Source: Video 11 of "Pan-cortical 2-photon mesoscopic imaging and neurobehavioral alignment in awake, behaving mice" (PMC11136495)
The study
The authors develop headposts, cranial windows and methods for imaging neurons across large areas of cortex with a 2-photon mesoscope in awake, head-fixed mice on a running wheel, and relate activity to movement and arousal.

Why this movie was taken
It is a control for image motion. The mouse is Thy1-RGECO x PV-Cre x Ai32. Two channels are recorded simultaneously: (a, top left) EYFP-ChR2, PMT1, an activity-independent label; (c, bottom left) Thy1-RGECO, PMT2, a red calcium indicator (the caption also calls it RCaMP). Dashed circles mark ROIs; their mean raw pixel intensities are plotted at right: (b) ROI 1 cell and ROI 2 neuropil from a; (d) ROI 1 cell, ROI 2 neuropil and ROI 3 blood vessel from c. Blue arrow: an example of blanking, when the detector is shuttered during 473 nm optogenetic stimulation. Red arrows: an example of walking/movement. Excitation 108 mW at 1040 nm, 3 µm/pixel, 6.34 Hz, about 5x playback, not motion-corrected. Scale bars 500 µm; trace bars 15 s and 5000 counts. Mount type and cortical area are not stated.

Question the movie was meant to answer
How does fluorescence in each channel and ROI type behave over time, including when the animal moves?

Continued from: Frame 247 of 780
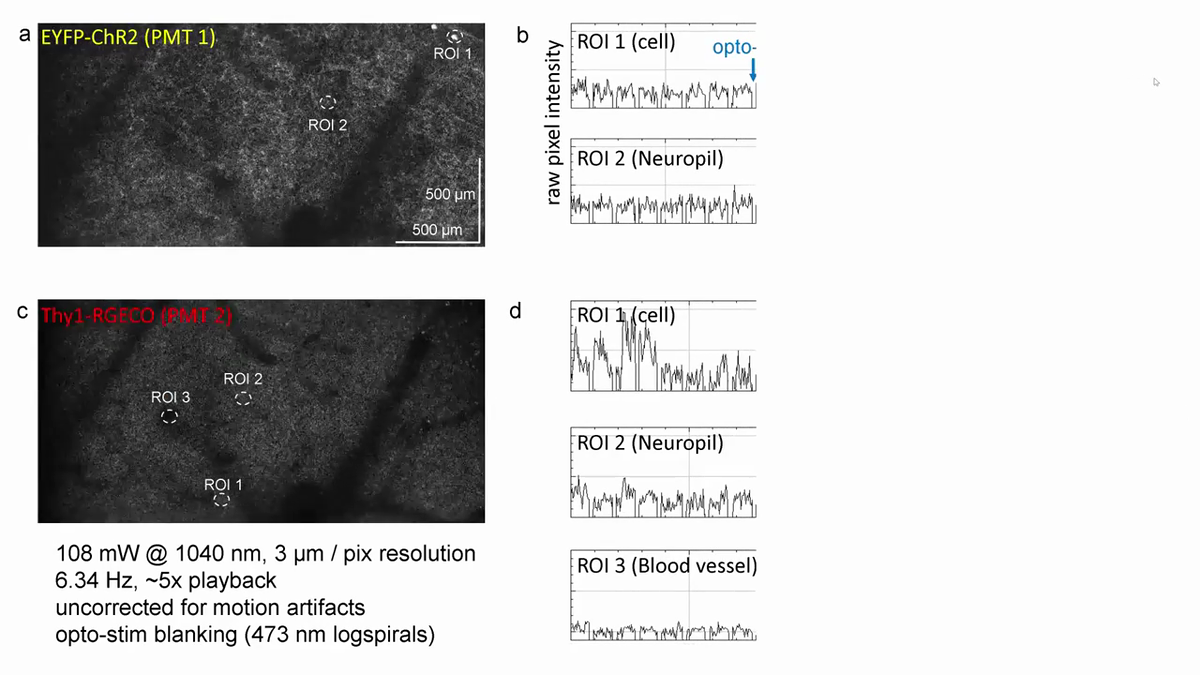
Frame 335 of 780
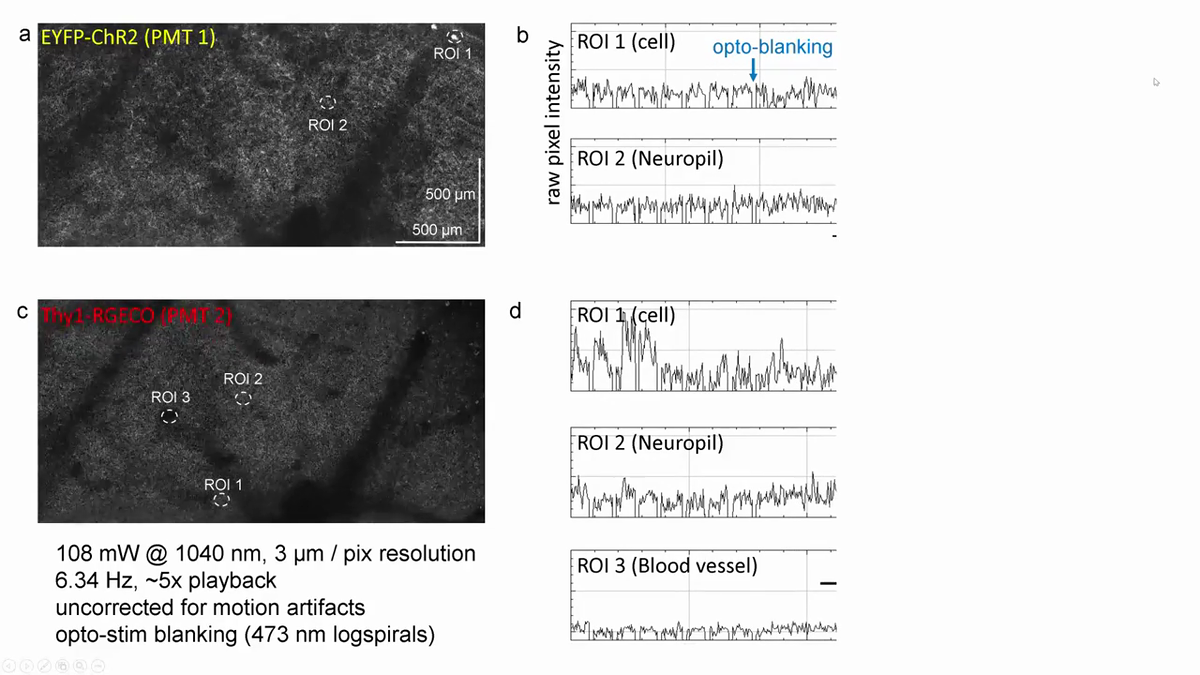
The RGECO cell now fires without light pulses driving the circuit: no new blanking follows the marked one, so parvalbumin cells have probably been left to their natural drive. After several small flickers it makes one clear transient, about halfway to its early maximum, which falls within about half a second, as expected when a short burst ends and calcium clears. Small, irregular peaks follow. The transient comes about four seconds after the last pulse, at or beyond the usual gap between light periods, so simple rebound from inhibition is unlikely and spontaneous or arousal-linked firing fits better.

The RGECO neuropil drifts up slightly and later makes a brief peak near its earlier maximum, when the cell is only modestly active, so local network activity need not follow this one cell. The EYFP cell stays low for about three seconds after blanking, spanning the RGECO transient, and is higher just before the neuropil peak. EYFP neuropil does not follow it, so noise or a small shift at that cell is likely. The vessel trace stays flat and the vessel shadows hold position, giving no sign of large displacement; walking is not yet marked.

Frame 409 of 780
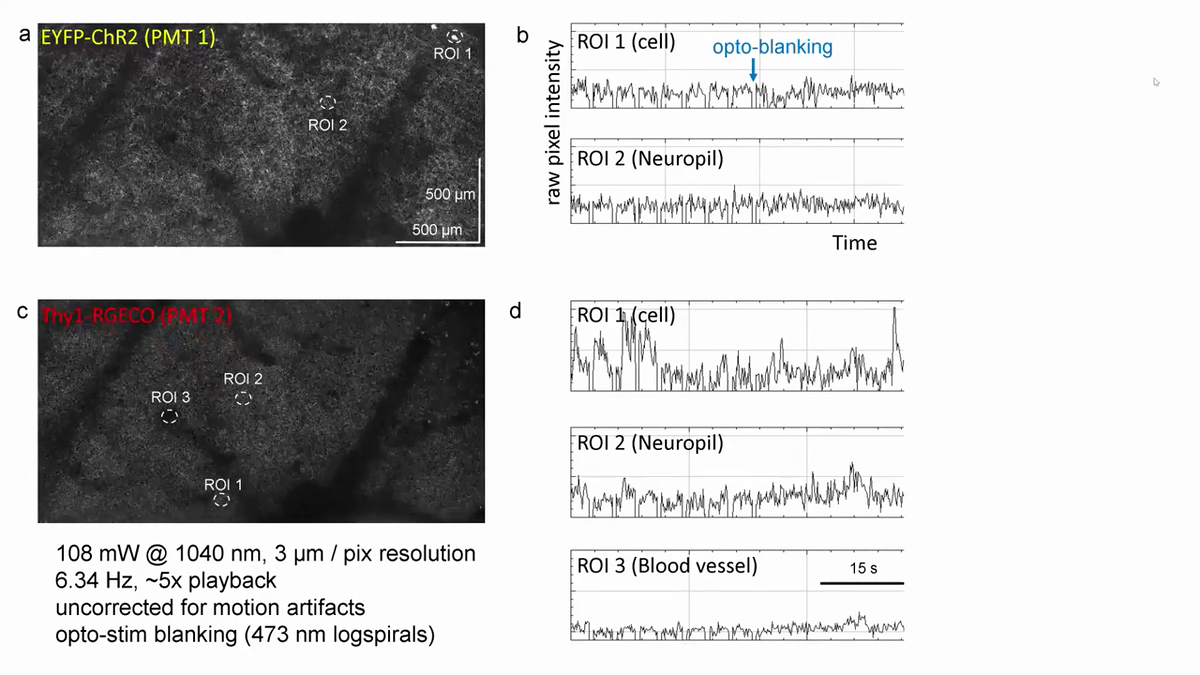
The pyramidal network probably becomes more active as a population, and the RGECO cell later fires a separate strong burst. Neuropil climbs over several seconds to its highest level yet, then falls back in about three seconds, while the cell rises only to an intermediate level. The rise is not local: RGECO brightens by roughly 10% across the whole field, more than two millimetres of cortex, for about three seconds, while EYFP changes by less than 1%. That contrast favours calcium over stronger excitation or a focal shift. Some seven seconds after the neuropil peak, the cell alone shoots up, slightly above its early maximum, and loses most of that signal within one to two seconds. No light period precedes either event, so neither needs rebound from parvalbumin-cell inhibition.

The vessel ROI rises slightly with the neuropil. Lacking indicator, it probably collects out-of-focus light from surrounding neuropil, so I treated it earlier as too clean a control; other vessel shadows brighten too, but less than the tissue between them. The EYFP cell makes one very short peak at the neuropil maximum, too brief to explain a rise lasting seconds. The cell's own burst has no vessel or EYFP match, favouring calcium, though brief local movement remains possible. Walking is still unmarked.

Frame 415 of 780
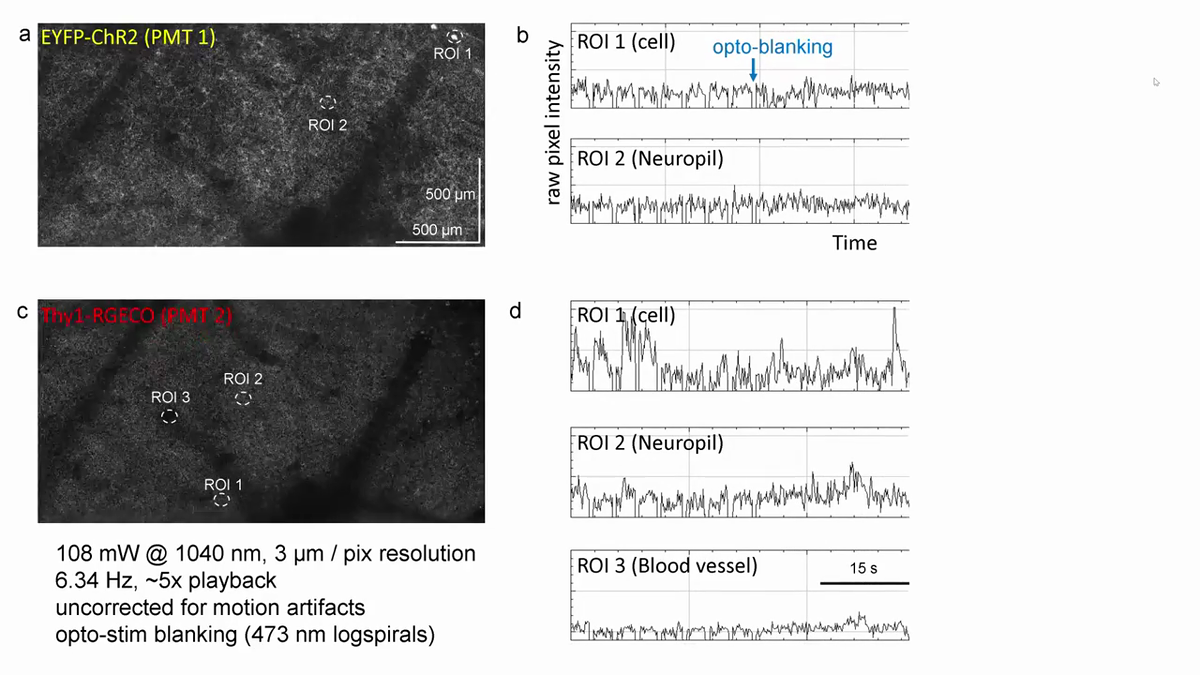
The parvalbumin interneurons have probably received another light pulse after about 25 seconds without one. Both labels vanish across the field, then EYFP returns almost everywhere while RGECO is still fully dark, and RGECO regains its texture shortly afterward. EYFP also led RGECO at several earlier pulses, in going dark as well as in returning. This suggests that the two images are shown slightly out of step, or that the detectors reopen at slightly different times; it is not a difference between the two cell types. The traces do not yet clearly show the matching plunge.

The RGECO cell had already dropped from its sharp burst before the darkness, so GABA released by this pulse cannot explain that fall. With the cell and its neuropil now low and only about a second elapsed, neither suppression nor rebound can be judged. A pulse following a long unstimulated spell could be more informative than the earlier closely spaced ones. The vessel shadows return in place, giving no sign of lasting displacement, and walking is still unmarked.

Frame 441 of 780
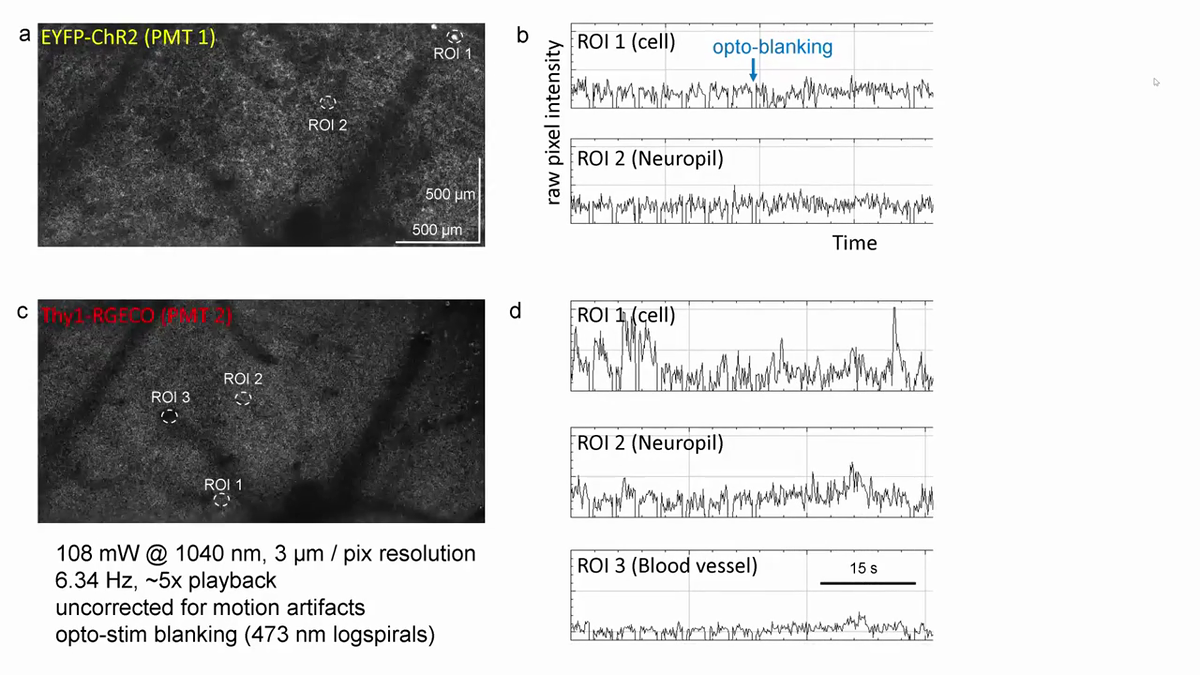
The RGECO cell stays near its low range after the light pulse, with only a modest brief peak far below the burst that preceded it. Its neuropil likewise keeps to its usual fluctuations, so releasing the network from parvalbumin-cell inhibition did not set off a strong rebound. This pulse followed a long unstimulated spell, so inhibition built up by closely spaced pulses is a poor explanation for the missing rebound. Suppression is not shown either, because the cell and neuropil were already low beforehand.

The traces now carry the matching plunge in both channels, confirming the recent darkness as blanking. The EYFP traces then return to their earlier level, and the mesh and vessel shadows keep their texture and place, so neither label loss nor large displacement shapes this quiet stretch. At its very end RGECO brightens by about 9% across the whole field while EYFP gains only about 1%. The pyramidal network may be starting a brief, widespread rise; the traces, drawn about a second behind the images by now, have not yet reached it. Walking remains unmarked.

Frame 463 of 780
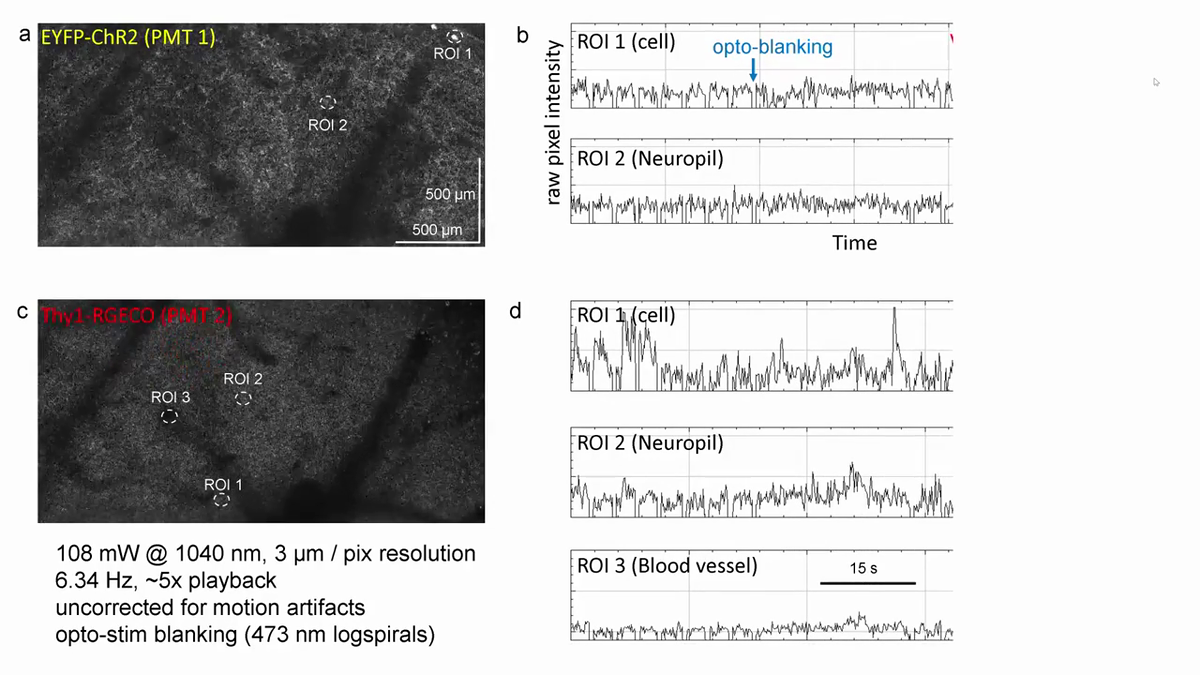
The pyramidal network makes a brief, widespread rise that another light pulse cuts short. RGECO neuropil reaches about its early maximum twice within a second, the RGECO cell makes a modest peak and the vessel lifts slightly. The image showed the same thing as a field-wide RGECO brightening, with EYFP almost unchanged, just before both labels went dark. The rise began before the blanking, so neither rebound nor the pulse explains it. EYFP neuropil makes one short peak at the same moment, so a small contribution from tissue shift or stray stimulation light is possible.

After this pulse the parvalbumin cells' release of the network again sets off no burst: the cell makes only small fluctuations near its low range and its neuropil is lower than just before. That would fit inhibition, but a short rise ending on its own would look the same. Both labels regain their texture and the vessel shadows hold their positions. A red annotation is just being uncovered beside the EYFP trace; it does not yet time any movement.

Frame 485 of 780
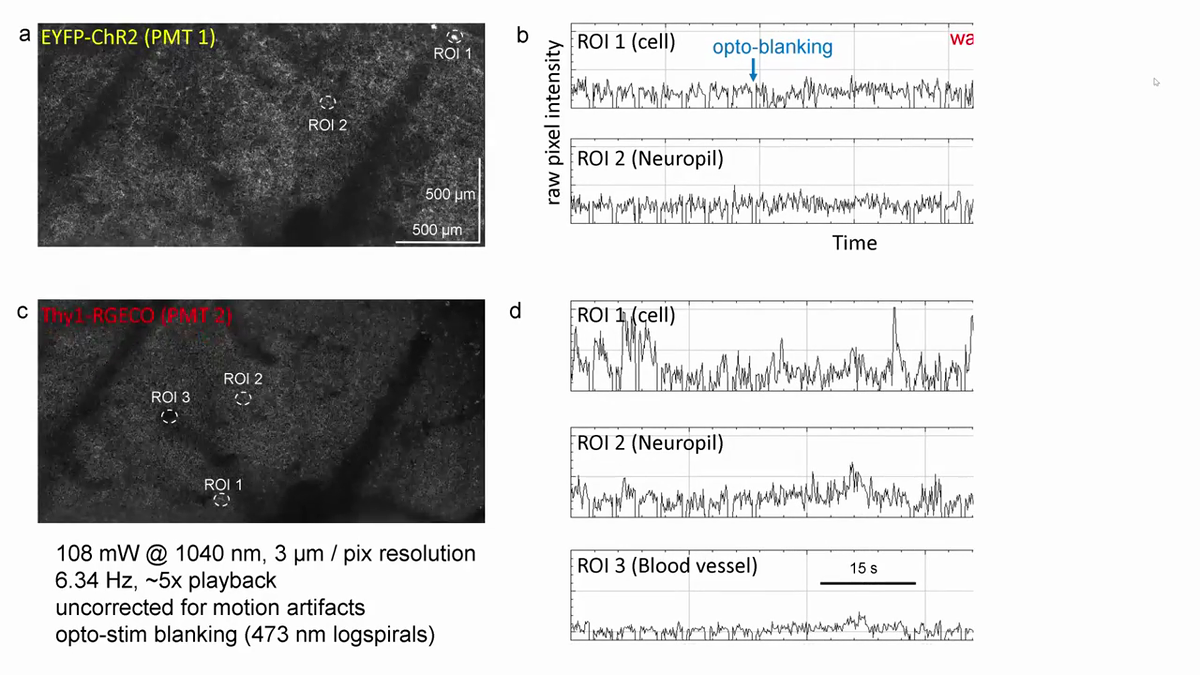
The RGECO cell probably fires a strong burst just after another light pulse. Both labels went dark together and soon regained their texture. About a second after the detector reopens, the cell's trace climbs steeply from its low range to near its early maximum, while RGECO neuropil stays in its usual range and the RGECO field as a whole stays flat. Little of the peak has been drawn, so its decay cannot yet be judged.

After several pulses with no clear response, this one makes rebound from parvalbumin-cell inhibition possible again, though the same cell has burst without a pulse. Arousal is a third possibility: the red annotation is a label, probably "walking". That text is only being uncovered, so it does not yet time the onset of movement.

The EYFP cell flickers for a single point near the RGECO cell's peak, but it sits far away and its flicker is much shorter than the climb. EYFP neuropil and the vessel trace show no matching rise and the vessel shadows hold position, favouring calcium over large lateral displacement, although a small axial shift at the RGECO cell remains possible.

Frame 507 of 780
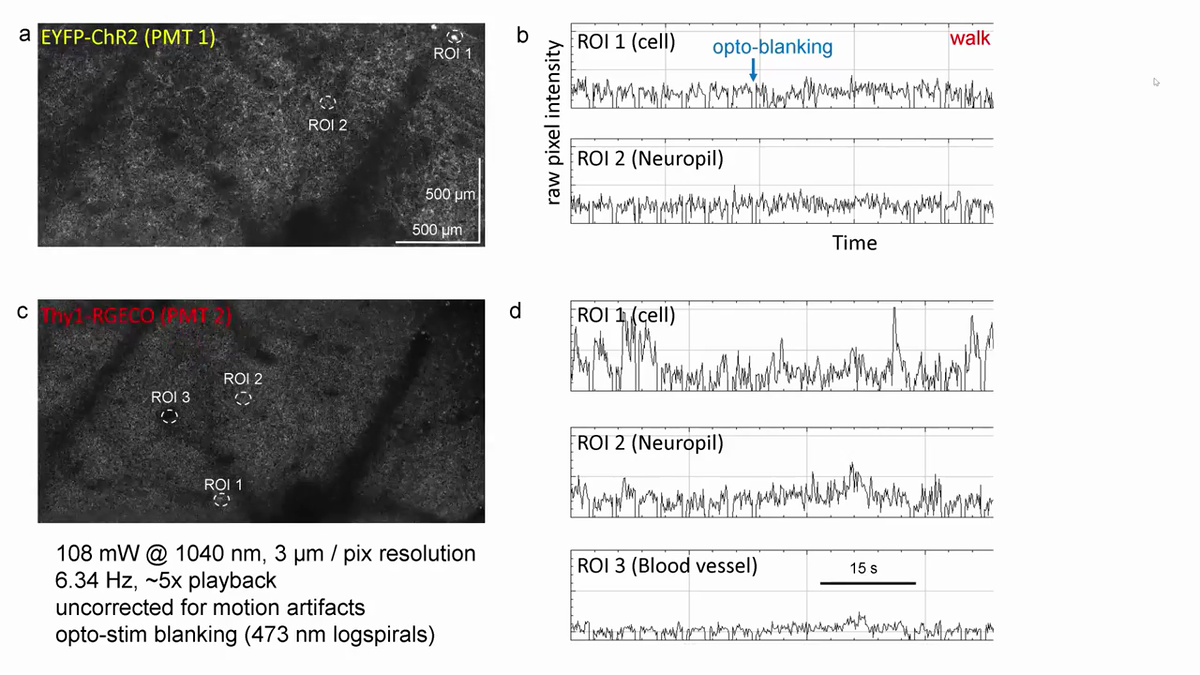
The RGECO cell probably stays in an active spell rather than firing one isolated burst. Its trace drops steeply from the peak seen earlier, then climbs again to near its early maximum within about two seconds. A new blanking falls in that gap: both labels went fully dark, RGECO returning last on the end-on vessel's side of the field. The drop began before the shutter closed, so parvalbumin-cell inhibition does not explain all of it. The second climb shows that this light pulse did not keep the cell silent for long. Rebound is possible, but because the cell was already active before the pulse, continuing drive, perhaps from rising arousal, explains both peaks at least as well.

RGECO neuropil stays within its usual range, so the network has not visibly joined in. EYFP and vessel traces stay near their usual levels and the vessel shadows hold position, arguing against large lateral displacement. The label now reads "walk", but without an arrow the onset of movement remains untimed.

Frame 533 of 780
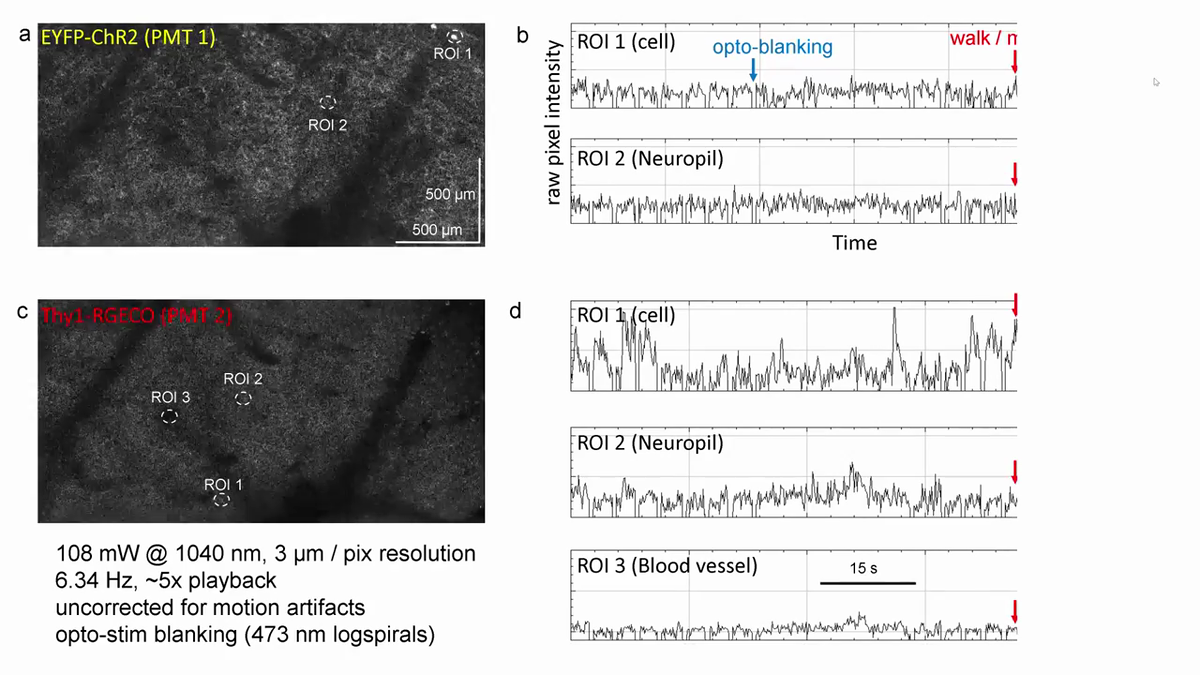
The mouse is probably beginning to walk, and the RGECO cell is already in an active spell. Red arrows are now appearing at the leading end of all five traces. About a second before the marked moment, the whole tissue shifts briefly by some 3 to 4 µm, the largest displacement so far, and is back in place within about half a second. Movement has probably begun by then. After the shift EYFP dims by 1 to 2% across the field, and RGECO about as much. Since EYFP does not follow activity, a small focal change is possible, or absorption by dilating vessels, as locomotion drives arterial dilation in other awake mice (PMC7556878).

The cell falls during and after a blanking, then climbs again to near its early maximum beside the arrow. The climb outlasts the shift, so displacement does not explain it. Earlier high peaks began several seconds before the mark, so marked movement cannot explain the whole spell. In other mice, cholinergic and noradrenergic input to cortex rises before walking (PMC5105162), which could drive such early firing. RGECO neuropil stays in its usual range. A further pulse has just darkened both labels, so rebound also remains possible.

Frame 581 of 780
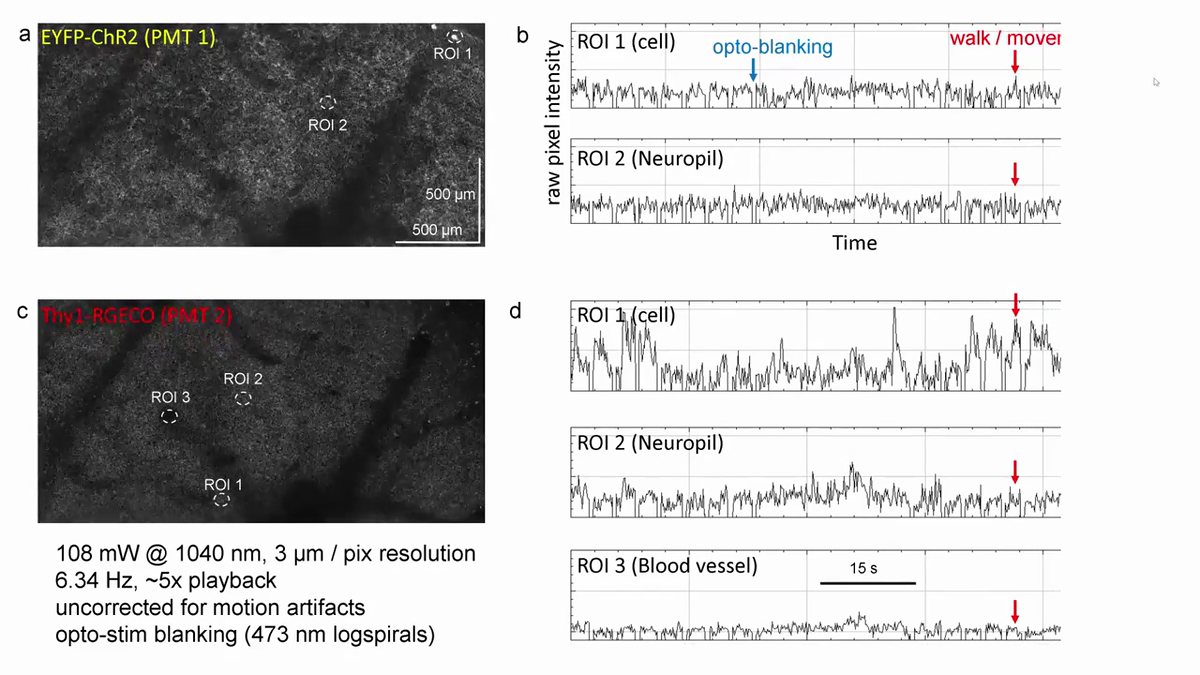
The RGECO cell probably remains active after the movement mark. It drops at a blanking just after the arrow, the trace of the darkness already seen in the images, restarts low and within about a second climbs again to near its earlier peaks. It holds a high, uneven plateau for two to three seconds, then declines over about two seconds to a lower level. No further blanking interrupts this decline, so calcium clearance as spiking slows is a good explanation. RGECO neuropil stays in its usual range, the RGECO field changes by only 2 to 3% and the vessel trace stays nearly flat, so no broad network rise accompanies the mark. In visual cortex of other mice, locomotion in darkness leaves most excitatory cells unmoved while exciting parvalbumin cells (PMC5030095), but the area here is not stated.

Movement contributes a little. The EYFP cell makes a small, brief peak at the arrow, a second tissue shift of about 2 µm passes, and field-wide EYFP stays 1 to 2% low. These are too brief or too small to explain the cell's sustained rise. Rebound after the pulse and arousal-linked drive remain inseparable here.

